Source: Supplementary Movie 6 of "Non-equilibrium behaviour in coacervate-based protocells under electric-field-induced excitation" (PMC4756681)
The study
The authors make membrane-free droplets (coacervates, used as simple synthetic protocells) by mixing positively charged poly-L-lysine with negatively charged 21-nt single-stranded DNA in a microfluidic channel. They then apply electric fields of different strengths and film the droplets. There are no living cells.

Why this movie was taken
It belongs to a series at increasing field strengths (10 to 100 V/cm); this one is at 100 V/cm. Confocal fluorescence is combined with the optical (grey) image in a single panel. Poly-L-lysine carries FITC (green) and the DNA carries Cy5 (red), so material containing both looks yellow to orange. The channel, 80 µm wide and 25 µm deep, runs vertically through the image, and the field is applied along it; which end is the negative electrode is not stated. Whether the field is already on in the first frame is also not stated. Recording lasts about 50 s, roughly 1 s per frame (played at 5 times real speed, 5 frames per second). Scale bar 50 µm.

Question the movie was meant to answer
How, if at all, do the droplets' shape, interior, position and surroundings differ over time at this field strength?

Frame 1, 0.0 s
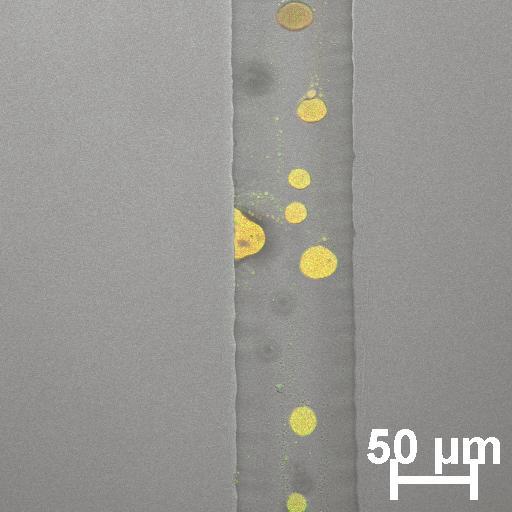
The droplets are complex coacervates: cationic poly-L-lysine and 21-nt anionic DNA bind through many weak, exchangeable charge contacts, and releasing their counterions helps drive them into a dense polymer liquid without a membrane. Interfacial tension normally rounds such droplets and lets them fuse. A field along the channel pulls the two polymers in opposite directions, acts on any net droplet charge and drives ion and fluid flow, so 100 V/cm tests whether the pairing and the interface hold.

Most free droplets, about 13–23 µm across, are still compact and nearly round, with both polymers mixed throughout at this resolution. The system is not fresh, however. The same droplets, in the same places, end the companion 70 V/cm run, so this set has already been through a field. A larger droplet has wetted the side wall and bulges into the channel, and it holds one or two small dark pockets, probably leftover polymer-poor vacuoles. The droplet near one end is wider across the channel than along it, and its neighbour is flattened where a small satellite sits against it. Fine fluorescent specks form files along the channel and arcs around the wall-bound droplet. The satellite, specks and pockets are all present when the 70 V/cm run ends, so they are probably material shed or trapped during that exposure.

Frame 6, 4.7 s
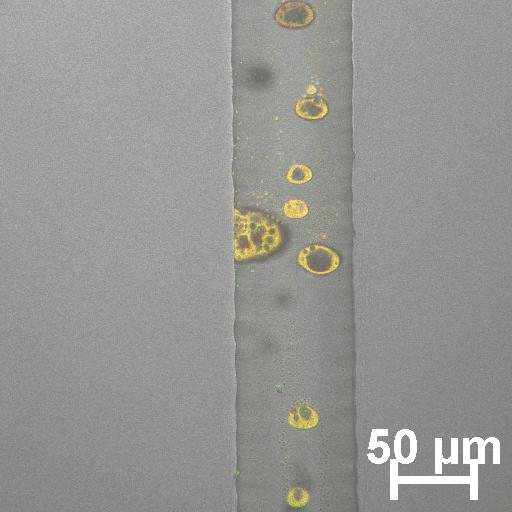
The coacervates stay unchanged through 2.8 s, then vacuolate within about two seconds: most, including the wall-bound one, by 3.8 s, and the two nearest the drift-leading end clearly only by 4.7 s, a lag that line-by-line scanning could exaggerate. Such near-synchrony implies a channel-wide trigger, most likely the field switching on between 2.8 and 3.8 s. The companion runs at 50 and 70 V/cm also start to change after about 4 s, whereas at 10 V/cm the droplets never vacuolate.

Many small polymer-poor vacuoles open by 3.8 s. By 4.7 s the largest free droplet has one dominant cavity inside a thin shell still holding both polymers, while the wall-bound droplet is foamy and bulges farther into the channel. This rapid coarsening suggests that vacuoles fuse inside a fluid matrix. Probably the field drives ions and polymers unevenly, loosening the poly-L-lysine–DNA pairing locally so that dilute liquid separates inside faster than it can escape; Joule heating could contribute.

Free droplets widen across the field, consistent with electrical stress and induced flow at a conducting liquid interface, and shift together by a few micrometres toward one end. Electrophoresis and bulk flow cannot be separated here.

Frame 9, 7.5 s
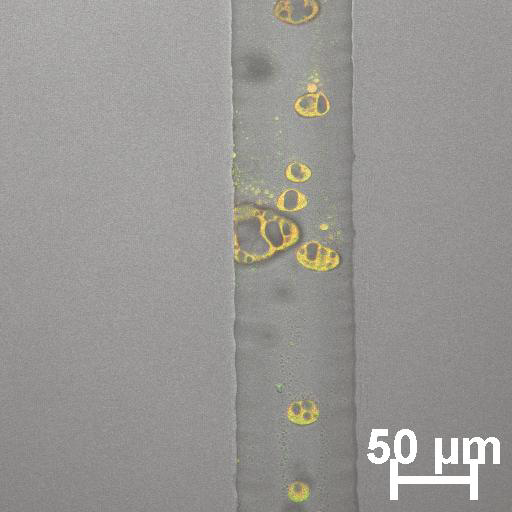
Vacuolation now looks like continuing turnover, so the single-cavity state at 4.7 s was not an endpoint. The largest free coacervate loses its dominant cavity by 5.7 s and holds many smaller vacuoles; by 7.5 s one medium-sized vacuole stands among small ones. Its neighbour goes the other way, from finely pocketed to one cavity, so the cycles are out of step after the shared onset. Probably charge-driven demixing keeps nucleating dilute liquid, vacuoles fuse, and large ones burst out through the thin shell. No rupture is seen, and the outline barely shrinks, so circulation carrying a cavity out of the confocal plane remains possible.

The wall-bound droplet coarsens from foam to a few large compartments by 6.6 s and reaches about halfway across the channel, probably because trapped liquid swells it and field or flow stress deforms it. The specks beside it, and beside the largest free droplet, become larger beads, suggesting local fusion or released polymer recondensing. Drift continues toward the same end.

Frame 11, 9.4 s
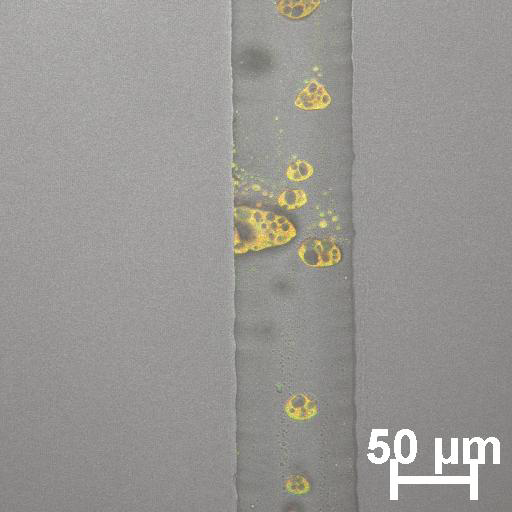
The coacervates now give direct evidence for bursting, which strengthens the turnover idea. The droplet with a satellite loses its larger side vacuole by 8.5 s, leaving a notch and hazy polymer at that margin, as if the thin shell opened and spilled liquid. By 9.4 s the satellite is gone and the droplet rises to a peak where it sat, filled with small vacuoles. The two have probably fused, with interfacial tension not yet rounding the outline, so the matrix remains fluid.

The wall-bound droplet resets too: its large compartments persist through 8.5 s, then give way to many small vacuoles and one blurred cavity near the wall. It narrows only slightly along the channel, from about 31 to 28 µm, so some trapped liquid may have escaped, but much may simply have been redistributed inside or moved out of focus. The largest free droplet rebuilds a big cavity by 8.5 s and is repartitioned by 9.4 s. More beads gather on its drift-leading side, perhaps expelled polymer recondensing.

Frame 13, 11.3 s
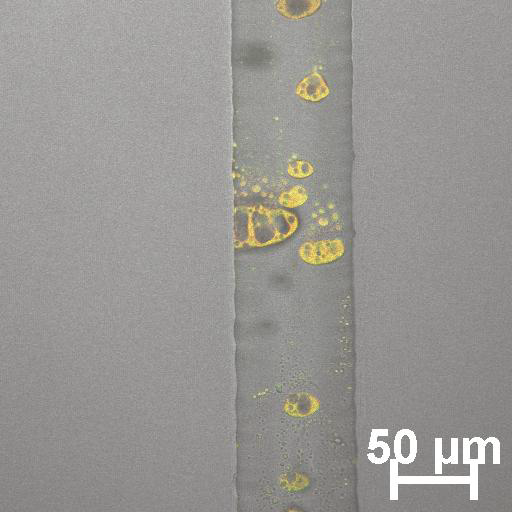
The coacervates continue to cycle between fine foam and large compartments, each on its own clock. The wall-bound droplet merges its small vacuoles into medium ones by 10.4 s, then into about three compartments split by thin polymer septa at 11.3 s, a second coarsening within about 2 s of its reset. Its matrix evidently stays fluid enough for vacuoles to fuse repeatedly.

The largest free droplet moves oppositely. Its big cavity, close to the margin at 10.4 s, disappears, leaving small vacuoles and a flattened, slightly dented leading side as the droplet shortens from about 19 to 16 µm. This favours venting there over circulation out of focus. The formerly peaked droplet changes from a triangle to a narrower diamond but keeps its point toward the drift, so interfacial tension has not yet rounded it after fusion, perhaps because field or flow stress keeps drawing that end out.

Fluorescent specks newly appear along the far wall, their front advancing tens of micrometres in a second while droplets drift only a few. Electroosmotic flow along that wall probably carries them, though individuals cannot be tracked.

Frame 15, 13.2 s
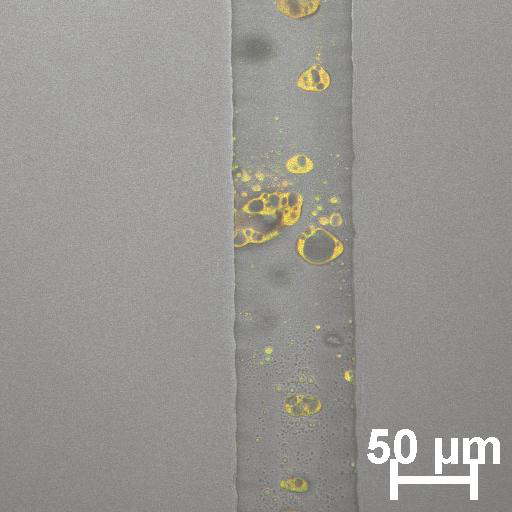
The wall-bound coacervate both takes in a neighbour and breaks open. By 12.3 s its septa have given way to one irregular cavity, and the small free droplet beside it disappears as a tip grows from its margin there, so the two have almost certainly fused. By 13.2 s its shell is interrupted at the wall and at its channel-facing side. Two vacuolated lobes flank a hazy gap, still within roughly the old footprint. Probably the swollen cavity burst through the thin shell, though the lobes may still join out of plane.

The largest free droplet re-inflates: its small vacuoles give way to a cavity about 19 µm across, and the droplet lengthens from about 16 to 22 µm. Swelling this large suggests that liquid enters from outside, perhaps by osmotic or electroosmotic uptake, as well as vacuoles merging. A nearby bead has also become hollow, so small condensates vacuolate too.

Upper free droplets still drift several micrometres while those near the opposite end barely move, which argues against one uniform bulk flow.

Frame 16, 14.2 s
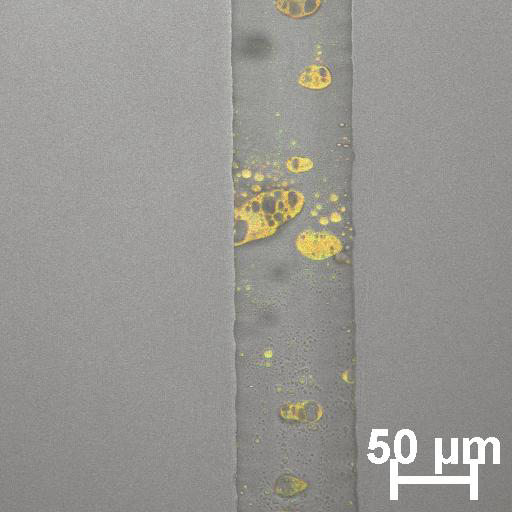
The coacervates reset and heal within about a second, so bursting does not end a droplet. The largest free droplet replaces its 19 µm cavity with nearly continuous matrix holding both polymers, leaving only small vacuoles, mostly near its margin. It shortens from about 23 to 19 µm along the channel but keeps its width. Probably the cavity vented, since haze and fine droplets lie on the drift-trailing side, and the fluid shell closed in. The width barely changes, so depth must also have shrunk, or the cavity left the focal plane.

The wall-bound lobes are one body again, with discrete vacuoles in thick matrix. They had either stayed joined out of plane or re-fused, so the rupture was at most partial. The hollow bead has filled too, so small condensates also cycle.

Toward the opposite end, one droplet shifts about 4 µm against the upper droplets' drift, supporting non-uniform, perhaps recirculating flow. Its neighbour stretches into a teardrop, probably under local flow or electrical stress.

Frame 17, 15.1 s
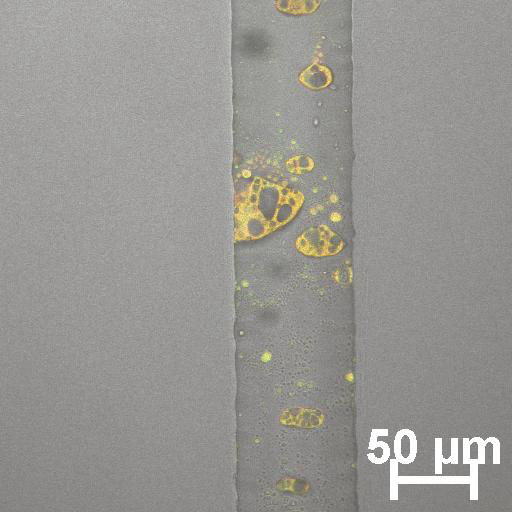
The coacervates are filling with liquid again and taking in small condensates. The largest free droplet, nearly solid a second ago, now holds several medium vacuoles, so nucleation and coarsening restart immediately after a reset. It rises to a peak where the nearest bead disappears, so the two have probably fused. The wall-bound droplet likewise spreads over the place of at least one bead and lengthens from about 35 to 40 µm along the channel. Its vacuoles coarsen, the largest reaching about 20 µm. Expelled or leftover polymer can therefore be recaptured, not only lost.

The free droplet farther along the drift direction has exchanged its foam for one dominant cavity in a thin shell, pointed toward its file of beads.

Near the opposite end, one droplet moves about 4 µm against the earlier upper drift, again favouring non-uniform flow. The teardrop loses its tip, consistent with interfacial tension retracting it. A hollow droplet also becomes visible at the far wall, probably carried into the focal plane, although recondensed polymer remains possible.

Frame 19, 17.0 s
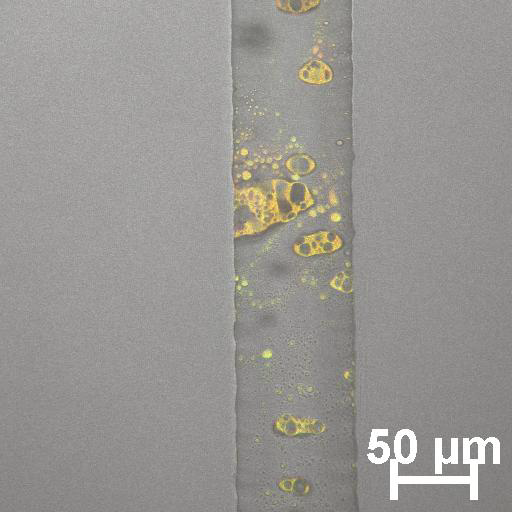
The wall-bound coacervate shows a vacuole bursting outward. By 16.0 s its largest vacuole lies open to the channel on the drift-leading side, leaving a notch with dark haze. At 17.0 s that gap is mostly closed, with two large compartments near the tip and fresh foam toward the wall. More beads then fill the space beyond the opening, and fine specks extend tens of micrometres farther, probably expelled polymer that recondensed and was carried by flow.

The largest free droplet gathers its vacuoles into one cavity and becomes rounder by 16.0 s. It then holds several smaller vacuoles and flattens from about 20 to 16 µm along the field, as venting followed by renewed electrical or flow stress would predict.

Beads ahead of the upper free droplet carry relatively more DNA signal, whereas many trailing specks look richer in poly-L-lysine. This hints that the field partly separates the polymers, though the pattern is mixed.

Near the opposite end, a droplet moves about 4 µm against the upper drift and becomes waisted, without dividing.

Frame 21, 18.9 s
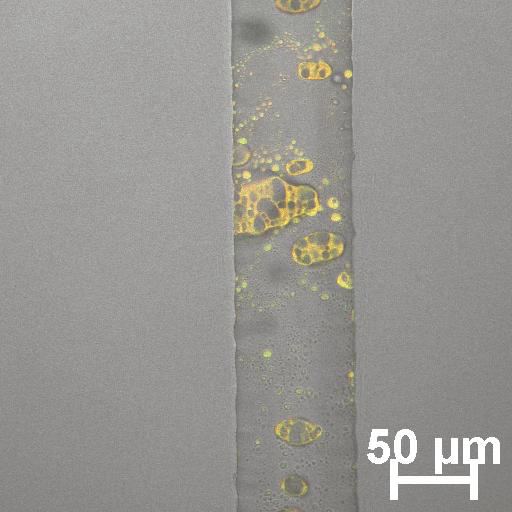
The coacervates are still cycling, and this interval shows that losing a cavity need not mean venting. The largest free droplet swells from about 16 to 21 µm along the field as two large compartments form by 17.9 s. By 18.9 s medium vacuoles replace them at nearly constant size, so its liquid was probably redistributed internally or a cavity left the focal plane. The smaller hollow droplet beside the wall-bound one instead loses its single cavity and stays flatter, as venting predicts.

The wall-bound droplet loses its two tip compartments and coarsens nearer the wall, leaving a narrower, finely vacuolated tip. Beyond its drift-leading side, bright material at the wall gives way to a faint, thin-shelled body about 11 µm across, probably a swollen condensate.

The fine-speck front advances roughly 30 µm while the upper droplet moves only 1–2 µm, supporting flow transport of small condensates. The largest free droplet now moves about 3 µm back toward the opposite end, so the reversal already seen there has reached mid-channel and flow or forces keep changing along the channel. Near the opposite end, the waisted droplet fills out as its vacuoles enlarge, so necking has not led to division.

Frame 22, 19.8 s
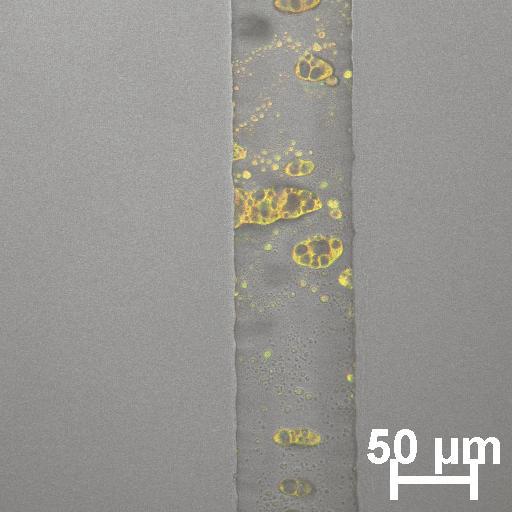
The coacervates swell and empty out of step, and this second brings the wall-bound droplet's clearest deflation so far. It shortens from about 37 to 25 µm along the channel while keeping its reach across it, and smaller vacuoles replace its large compartments. Fluid loss through ruptured shells is the likely cause, although no opening is caught and field or flow stress may also flatten it. The swollen body at the wall becomes a smaller, brighter, vacuolated condensate, supporting the idea that it was an inflated coacervate; a bead beside it also disappears and may have fused.

The largest free droplet coarsens its vacuoles at nearly constant size, as internal merging predicts. The upper droplet instead swells from about 12 to 17 µm along the field, with two compartments pressed against a thin septum, and peaks where small beads had sat, probably through fusion.

Near the opposite end, the previously waisted droplet flattens from about 16 to 11 µm, still undivided. Its neighbour widens as two vacuoles replace one cavity.

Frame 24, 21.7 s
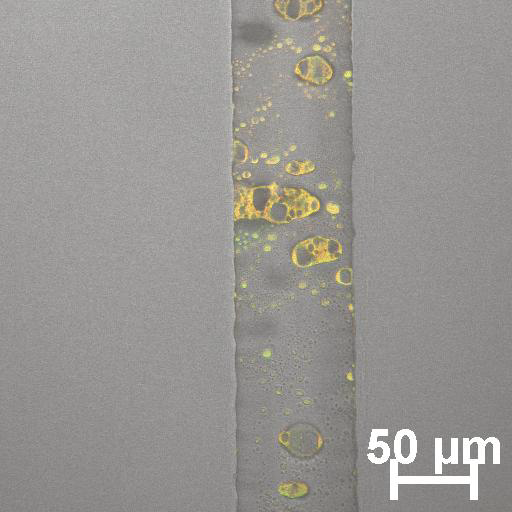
The coacervates reinflate at several sites while others collapse. Near the opposite end, the once-waisted droplet, still flat and pocketed at 20.8 s, swells from about 11 to 21 µm along the field by 21.7 s. It becomes a faint, thin shell with denser polymer left at its two sides. Its width barely changes, so liquid probably entered from outside, although a shift in focal plane could contribute. Its neighbour merges two vacuoles into one cavity, then becomes compact and bright, as venting predicts. Small condensates at both walls also turn hollow.

The wall-bound droplet coarsens again, to two large compartments. Beside it near the wall, on the drift-trailing side, a cluster of poly-L-lysine-rich specks appears and grows. This strengthens the hint that the field partly separates the polymers, probably drawing poly-L-lysine toward that end.

Two touching beads off its tip become one larger bead by 20.8 s, almost certainly by fusion, and the beads on its leading side become fewer and larger.

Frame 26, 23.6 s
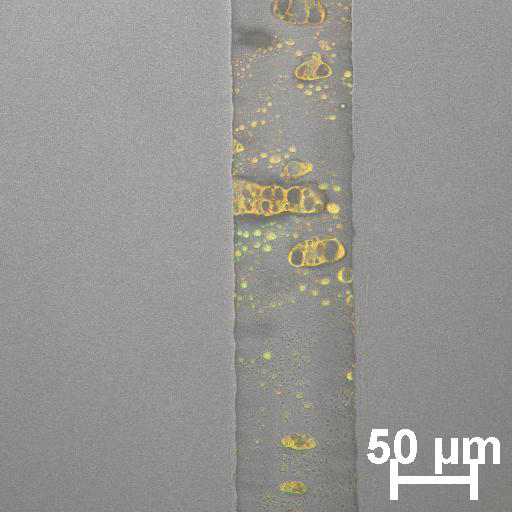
The coacervates vent and refill within about a second, and released or leftover polymer is gathering into larger condensates. Near the opposite end, the faint shell contracts from about 21 to 13 µm along the field by 22.6 s, split by several septa, and is compact and about 10 µm long by 23.6 s. Brighter matrix returns as it shrinks, so its inflation was reversible and most of its liquid probably vented, though no opening is caught. The hollow condensate at the near wall likewise collapses to a small remnant.

The wall-bound droplet still has two large compartments, now nearer its tip, at 22.6 s, then holds many medium vacuoles while narrowing along the channel. The largest free droplet rebuilds two end cavities around a row of small vacuoles. The upper droplet shrinks to foam, then reopens two cavities and peaks toward the drift-leading side, perhaps after taking in a bead.

The poly-L-lysine-rich specks grow to about 4–5 µm, probably by fusion and further condensation, so this enriched material stays separate.

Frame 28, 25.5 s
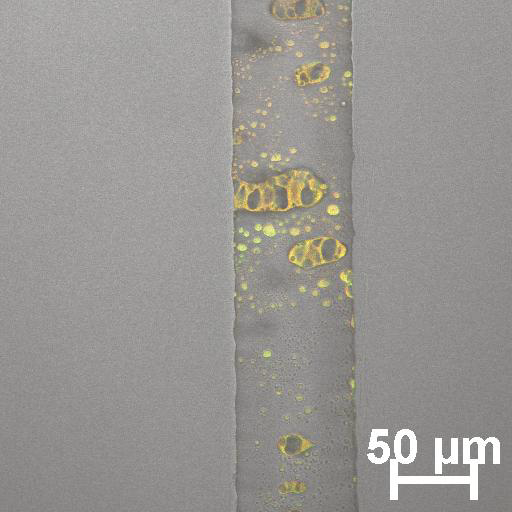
The wall-bound coacervate grows by fusion. The second of the two original small free droplets, which has sat on its drift-leading side since the first one fused, vanishes by 24.5 s as a foamy bulge appears in exactly that place. The bulge is still there at 25.5 s, so interfacial tension has not yet flattened it. Within the enlarged body, small vacuoles coarsen into several large compartments separated by thick septa.

The largest free droplet merges its two end cavities and central foam into one large cavity by 24.5 s, with small vacuoles bulging from its margin. A second later it is smooth and divided again at about the same size, which favours internal redistribution over venting. The upper droplet loses its peak and two cavities, then opens one larger vacuole.

Near the opposite end, the flat droplet reinflates to about 14 µm along the field around a single cavity, and its thick matrix is drawn into a tip, while its neighbour stays flat.

The poly-L-lysine-rich condensates cycle too: one hollows, then becomes a solid bead of about 7 µm, so enough DNA probably remains to hold it together.

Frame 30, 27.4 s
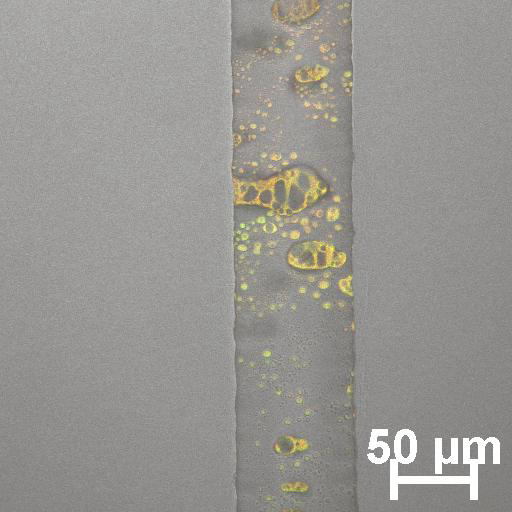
The coacervates complete another collapse-and-refill cycle, and the wall-bound droplet absorbs the bulge left by fusion. By 26.4 s its outline is a smoother spindle, as interfacial tension predicts. Several large compartments have given way to finer foam and hazy pockets, and the droplet narrows from about 26 to 22 µm along the channel, so some liquid probably escaped. By 27.4 s two large compartments, split by a thin septum, swell its outer part to about 28 µm while the wall end stays a narrower, vacuolated neck.

The largest free droplet pushes out a thin-walled lobe around a cavity, which shrinks to a dense, still attached knob about 8 µm across; venting is likely, and division has not occurred. The upper droplet inflates, then flattens from about 14 to 11 µm into foam.

Near the opposite end, the teardrop's tip rounds into a foamy lobe. Two condensates at the far wall become one, probably by fusion, and the large poly-L-lysine-rich bead hollows again, confirming that its cycle repeats.

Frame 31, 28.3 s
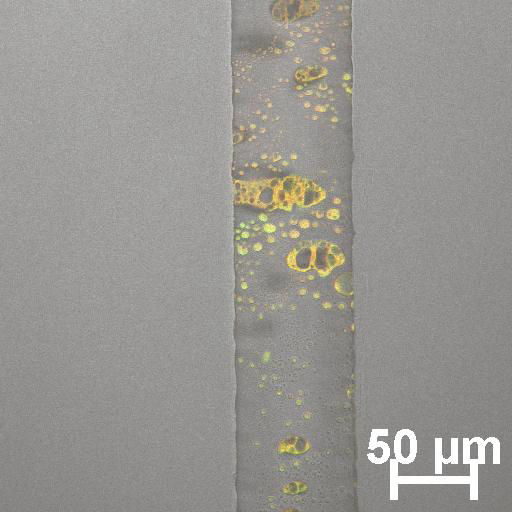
The coacervates again collapse and refill out of step, and a lobe that looked ready to separate is taken back. The wall-bound droplet's two large outer compartments give way to small and medium vacuoles as it narrows from about 28 to 21 µm along the channel. Venting is likely: a small notch lies in its drift-trailing margin, though no opening is caught.

The largest free droplet reinflates, to roughly 20 µm along the field. Two large cavities now flank a thick septum, and its dense knob becomes part of a broader, vacuolated end. The knob therefore stayed connected to fluid matrix, and interfacial tension and swelling probably reabsorbed it. Near the opposite end, the other lobed droplet also becomes more compact, while its flat neighbour opens vacuoles.

The upper droplet coarsens its foam at nearly constant size, as internal merging predicts. The large poly-L-lysine-rich bead fills again, while the far-wall condensate becomes a faint, thin-shelled body about 12 µm across, so small condensates also keep separate clocks.

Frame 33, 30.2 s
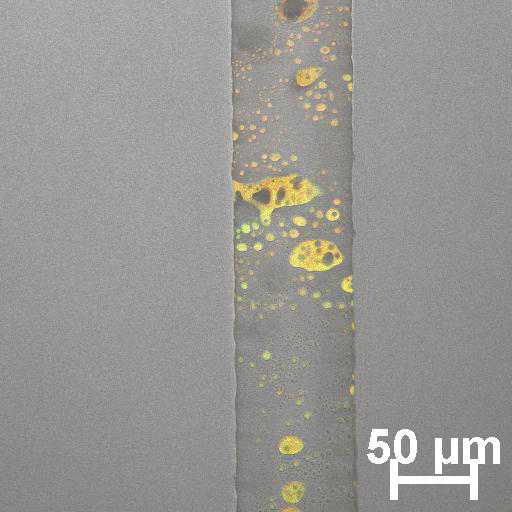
The coacervates now refill with dense matrix almost together, unlike their earlier out-of-step resets. By 29.2 s both droplets near the opposite end and the far-wall condensate are mostly filled; by 30.2 s the upper droplet is mostly solid and the largest free droplet has traded large cavities for small round vacuoles. The flat end droplet also rounds from about 7 to 14 µm along the channel, and specks barely move. The field has probably been switched off or weakened, letting poly-L-lysine–DNA pairing recover and interfacial tension dominate. The companion runs at 50 and 70 V/cm end with the same abrupt refill and stop, which makes a chance overlap of cycles unlikely, even though the droplet at the drift-leading end still keeps a large cavity.

The wall-bound droplet joins the poly-L-lysine-rich bead through a thin neck at 29.2 s, which thickens by 30.2 s, so at least one enriched condensate is recaptured. The stalk still looks poly-L-lysine-rich, so mixing is incomplete, and its irregular outline suggests the thick matrix relaxes slowly.

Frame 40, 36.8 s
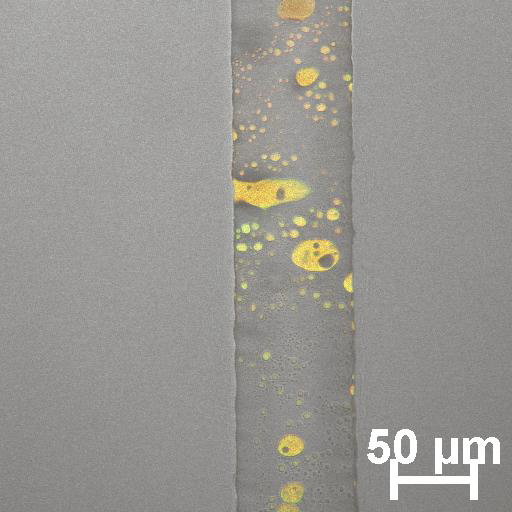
The coacervates are now relaxing rather than cycling, which strengthens the idea that the field is off or much weaker. The drift-leading droplet loses its large cavity by 31.1 s, removing the earlier exception, and then stays solid. No fresh foam appears, and the specks hold their places, so demixing and flow have both largely stopped.

The wall-bound droplet loses most of its vacuoles by 34.0 s, keeping one prominent pocket. Its poly-L-lysine-rich stalk shrinks over about 5 s to a slight bump, as interfacial tension working against a viscous matrix predicts. Its channel-facing tip still looks relatively poly-L-lysine-rich, so mixing lags behind shape recovery. The upper droplet loses its point, and the largest free droplet rounds from about 33 to 29 µm across. Its vacuoles become fewer while the largest grows, probably by fusion, so passive coarsening continues.

Toward the opposite end, fine dark-rimmed droplets become larger and more distinct, perhaps dispersed polymer condensing or merging. Nearby poly-L-lysine-rich beads stay separate.

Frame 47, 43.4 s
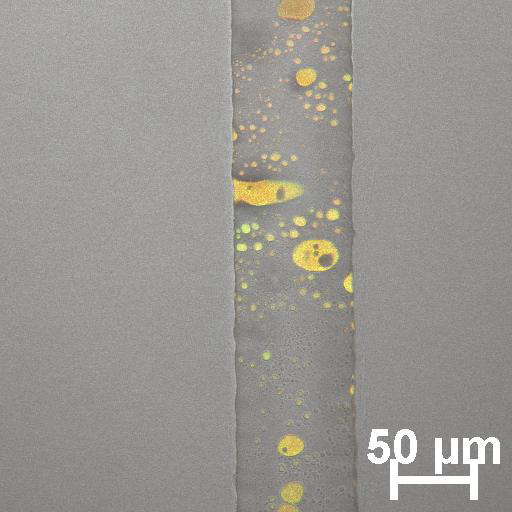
The coacervates keep relaxing slowly under interfacial tension, with no new foam, bursting or drift, as expected if the field remains off or weak. The wall-bound droplet draws its channel-facing tip back by about 4 µm over 6.6 s, and its last poly-L-lysine-rich bump flattens into a smooth outline. It stays elongated because it still wets the wall and its matrix is probably viscous. Its tip still looks poly-L-lysine-rich, so the polymers are mixing more slowly than the shape recovers. The upper droplet changes from tapered to nearly round.

The remaining vacuoles are being lost gradually. The pocket in the droplet near the opposite end shrinks without an opening, and a small bead beside the largest free droplet fills in. Dilute liquid is probably leaving through the matrix, unlike the one-second resets under the field. The largest free droplet keeps a big, now rounder vacuole, so full recovery outlasts this interval. The poly-L-lysine-rich beads neither move nor fuse, so the composition differences left by the field persist between separate condensates.

